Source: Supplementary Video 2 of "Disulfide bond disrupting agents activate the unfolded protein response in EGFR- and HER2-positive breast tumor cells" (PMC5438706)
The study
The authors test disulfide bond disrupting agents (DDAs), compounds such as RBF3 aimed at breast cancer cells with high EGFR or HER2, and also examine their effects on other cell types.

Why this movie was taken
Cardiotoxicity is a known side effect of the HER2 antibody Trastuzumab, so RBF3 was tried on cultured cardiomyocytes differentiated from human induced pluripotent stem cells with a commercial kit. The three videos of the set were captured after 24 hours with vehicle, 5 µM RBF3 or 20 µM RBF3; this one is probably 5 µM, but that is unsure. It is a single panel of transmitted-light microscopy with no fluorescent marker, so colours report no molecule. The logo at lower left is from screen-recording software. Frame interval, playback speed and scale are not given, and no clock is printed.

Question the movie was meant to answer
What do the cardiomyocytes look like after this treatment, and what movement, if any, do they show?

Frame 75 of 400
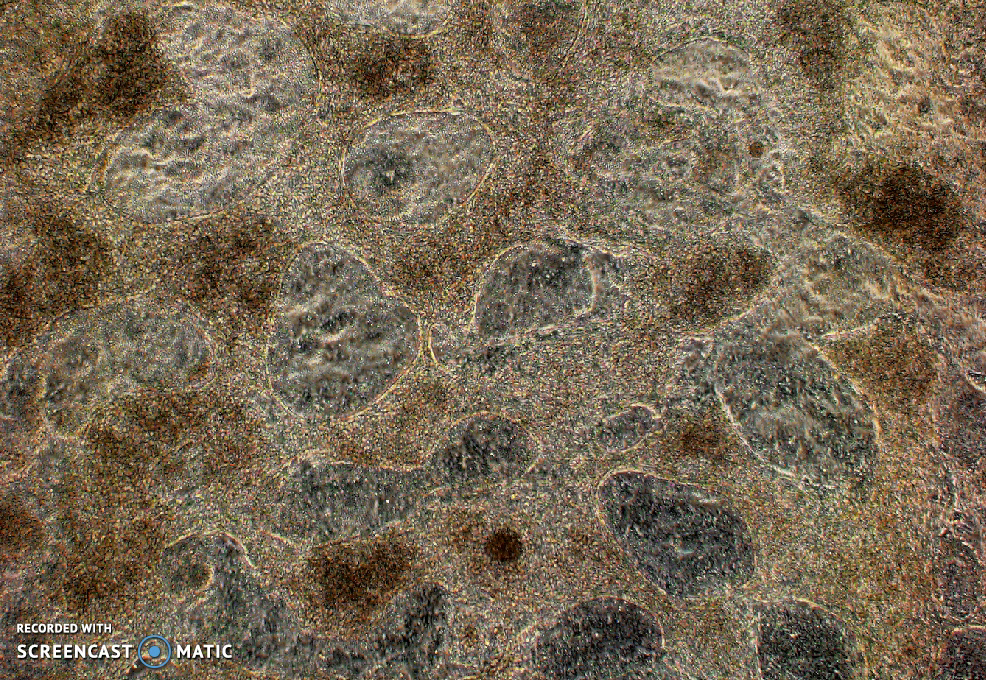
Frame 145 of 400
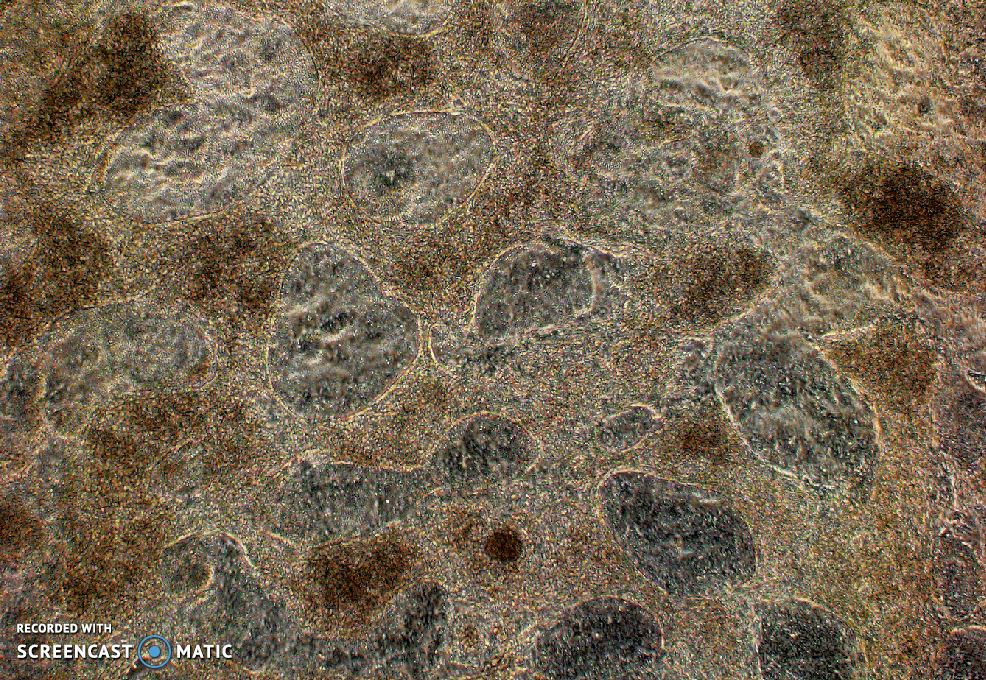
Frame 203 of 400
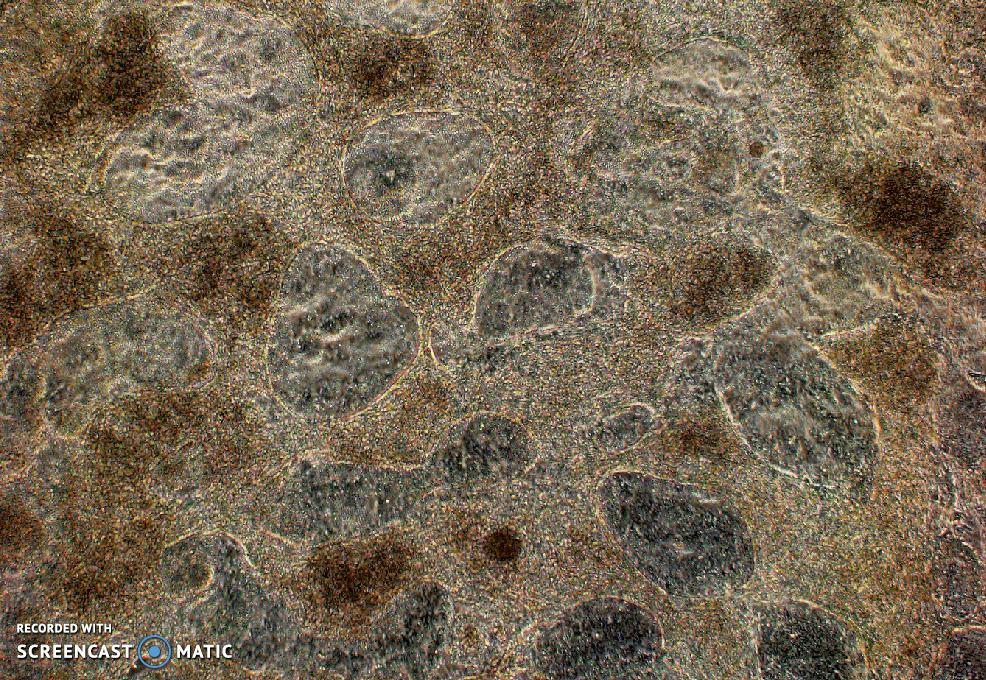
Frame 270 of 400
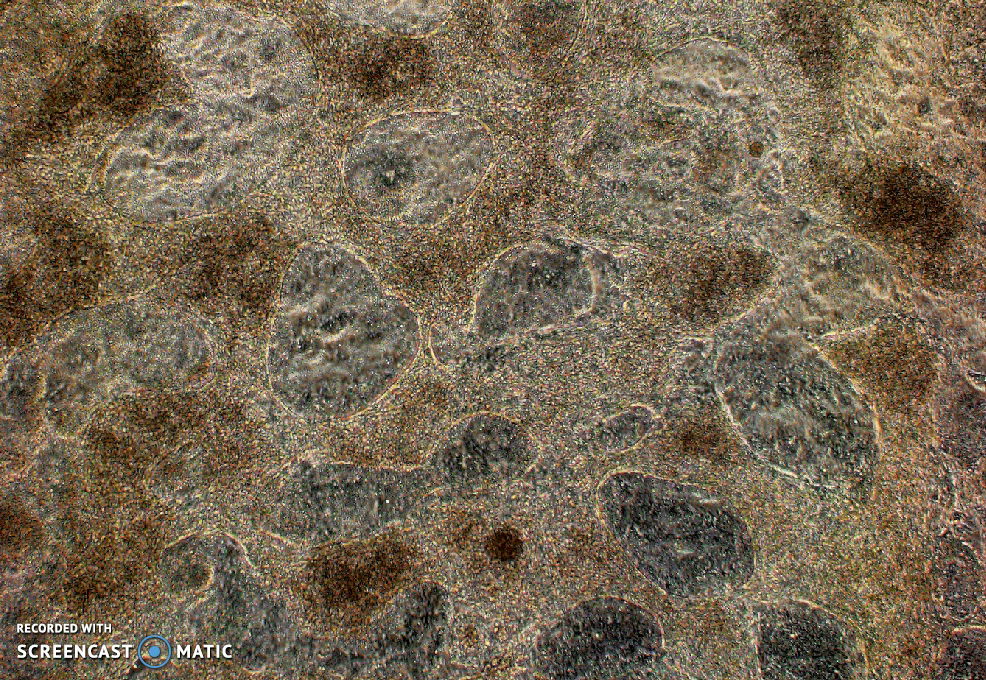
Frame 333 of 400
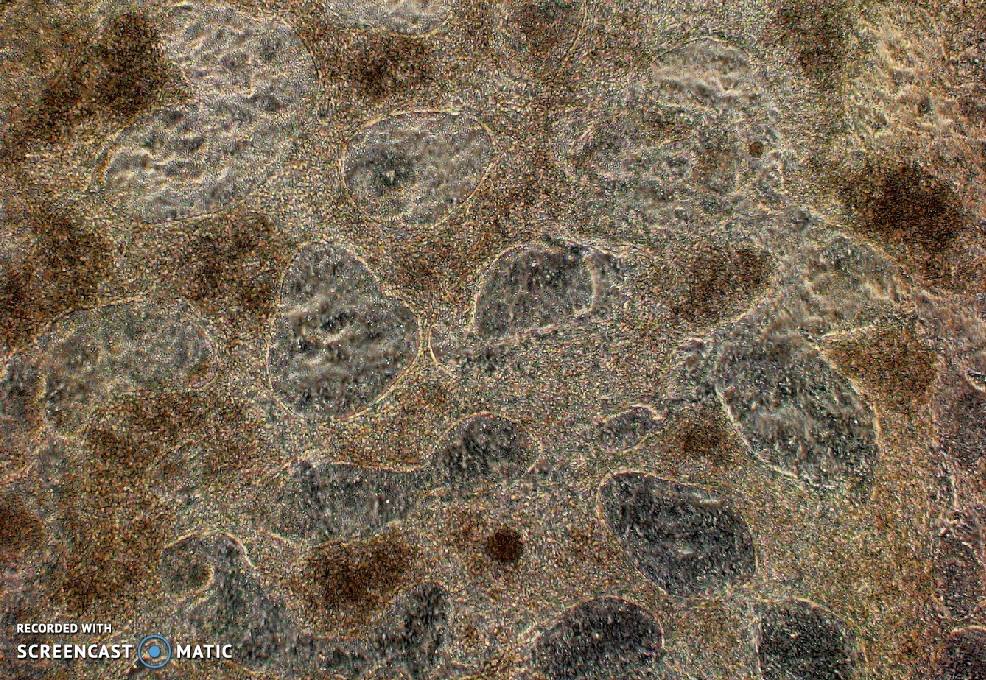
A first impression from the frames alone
A local patch switches between strong and weak beating in step with changes in the sheet's beat interval. From the tracked notes: the patch makes strokes of about 5-6% of the clump's width at about frames 41-95, 185-245 and 320 to the end, and less than half that in between. Strong spells go with intervals of about 14 frames, weak spells with about 12.5-13, three times over, while the other bands keep beating. Known biology: slowly recovering or poorly coupled heart tissue can fail at shorter intervals. Inference: either a rate-dependent local conduction block, or alternation between two leading regions that spread differently. In the second case the changed interval marks a change of source and does not cause the dropout. One treated field cannot link this to RBF3.

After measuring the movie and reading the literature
Heart-cell patch moves fully when neighbouring tissue lags
In one dish of lab-grown human heart muscle, a small patch resumed full-size beating three times, each time in the same beat that the tissue to its lower right contracted late and one beat before the rest of the sheet slowed, but film alone cannot show whether the patch was pulled differently or itself contracted differently.

Tests that could not be run come first: no voltage, calcium, pacing or cutting, and one treated field. Cause and drug effect are therefore untested.

What is seen. After removing duplicate frames the clump moves 2.3-3.3 px in 13 beats, 1.1 px in 2 fading beats and 0.2-0.8 px in 11 beats, while the left band and lower-right strip keep moving. The first reader's switching patch is real.

Its link to the sheet's interval is not as described. In 3 of 3 restarts the sheet interval before was still short; the lower-right tissue then contracted late, the clump made a full stroke in that same beat, and only the next sheet interval was long. In 2 of 2 fadings the clump weakened while sheet intervals were still long. Stroke is unrelated to the preceding sheet interval (0.04) but follows the lower-right lag (0.79) and, equally, the lower right's own interval (0.80). The local interval separates strong, fading and weak beats completely in 26 beats. So a block set by the sheet's interval is unlikely, while a local interval effect remains open.

What it may be. The lower-right tissue keeps its waveform and shifts by 0.2-0.33 cycle. If border tissue is simply pulled by two regions, adding their two fixed movements should predict beats not used for fitting. It does so in the little window and strip top (R2 0.95-0.97), better than models switched by local interval (0.68-0.88), and in the clump's late beats (0.92). It does not in the clump's fading beats (0.21) or the narrow strip (-1.26), and stroke at equal lag differs going up and down. Cancelling pulls are thus the best single reading, at about 50%, firmer for the window and strip top than for the clump.

Why the lag switches is open. Lower-right intervals match the sheet interval one beat later (0.71-0.76), as if the lower right led or lay on a return path.

Other movies. Vehicle and 20 µM fields also split into regions with different periods (2 of 2), without this switch (0 of 2). Summed pulls were modestly supported in vehicle and not at 20 µM. Regional beating is not specific to RBF3.

In print. The paper says only that beating was unaltered; Figure 7A matches this field to 5 µM. Intermittent entrainment of iPSC heart tissue is known. A decisive test is calcium with motion: a cancelling patch would show full calcium transients in weak spells, a blocked one would not.

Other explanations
Local interval-dependent response (block or weak contraction when the lower-right tissue's own interval is short), about 25%. FOR: complete separation of stroke by local interval, 26 of 26 beats ordered by class, and no hysteresis. AGAINST: predicts window and strip top worse than the additive model; local interval and lag are tied by arithmetic (partial correlations 0.52 and 0.48), so they cannot be separated without pacing.

Sheet-interval-dependent block, as first written: about 3%. AGAINST: 3 of 3 restarts and 2 of 2 fadings in the wrong order; correlation 0.04.

Other true change in the clump's own contraction, about 15%. FOR: poor clump fit in fading beats, slow creep before strokes. AGAINST: coincides with neighbour timing in all restarts.

Recorder artefact, under 3%. AGAINST: local, survives duplicate removal; the one mid-movie freeze (frames 126-128) is at no restart.

Why the lag itself switches is a separate question: alternating sources, a loop with one variable limb, or phase resetting between two pacemakers. Lower-right lead fits all three; no full loop or source was seen.

RBF3 effect: cannot tell (one field; regional beating is in vehicle too).

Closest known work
Nearest: PMC12477673 (passages opened). Human iPSC heart tissue implanted in rabbit heart entrains intermittently; delays drift, lock, drift, with one Wenckebach-like rise. Same: two imperfectly coupled heart tissues with switching delay. Differs: graft and host, calcium and ECG. Left as new: within one cultured iPSC sheet, border stroke tied to the timing of a neighbour, and a delay jump one beat before the sheet slows (3 of 3).
PMC12900431 (passages opened): phase resetting in iPSC spheroids and a parasystole model with conduction delay. Same: phase-dependent timing. Differs: imposed light pulses.
PMC4452796 (passages opened): rat monolayers with shifting activation sites and reentry. Differs: calcium, rat.
PMC8178324 (passages opened): two joined clusters synchronise to a slower interval. Differs: no switching lag or stroke dropout.
PMC7511828 (not opened, search abstract only): motion vectors and field potential in iPSC sheets. May cover sheet mechanics.

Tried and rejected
Looped clip and duplicate frames as causes. Sheet-interval block. An additive fit across all states cannot discriminate, since two phases can fit any two states, so it was tested on held-out spells without detrending and with it. Strain and phase maps gave mixed signs, no activation map. A check returned nothing and was rerun; the control part of a check crashed and was rerun.

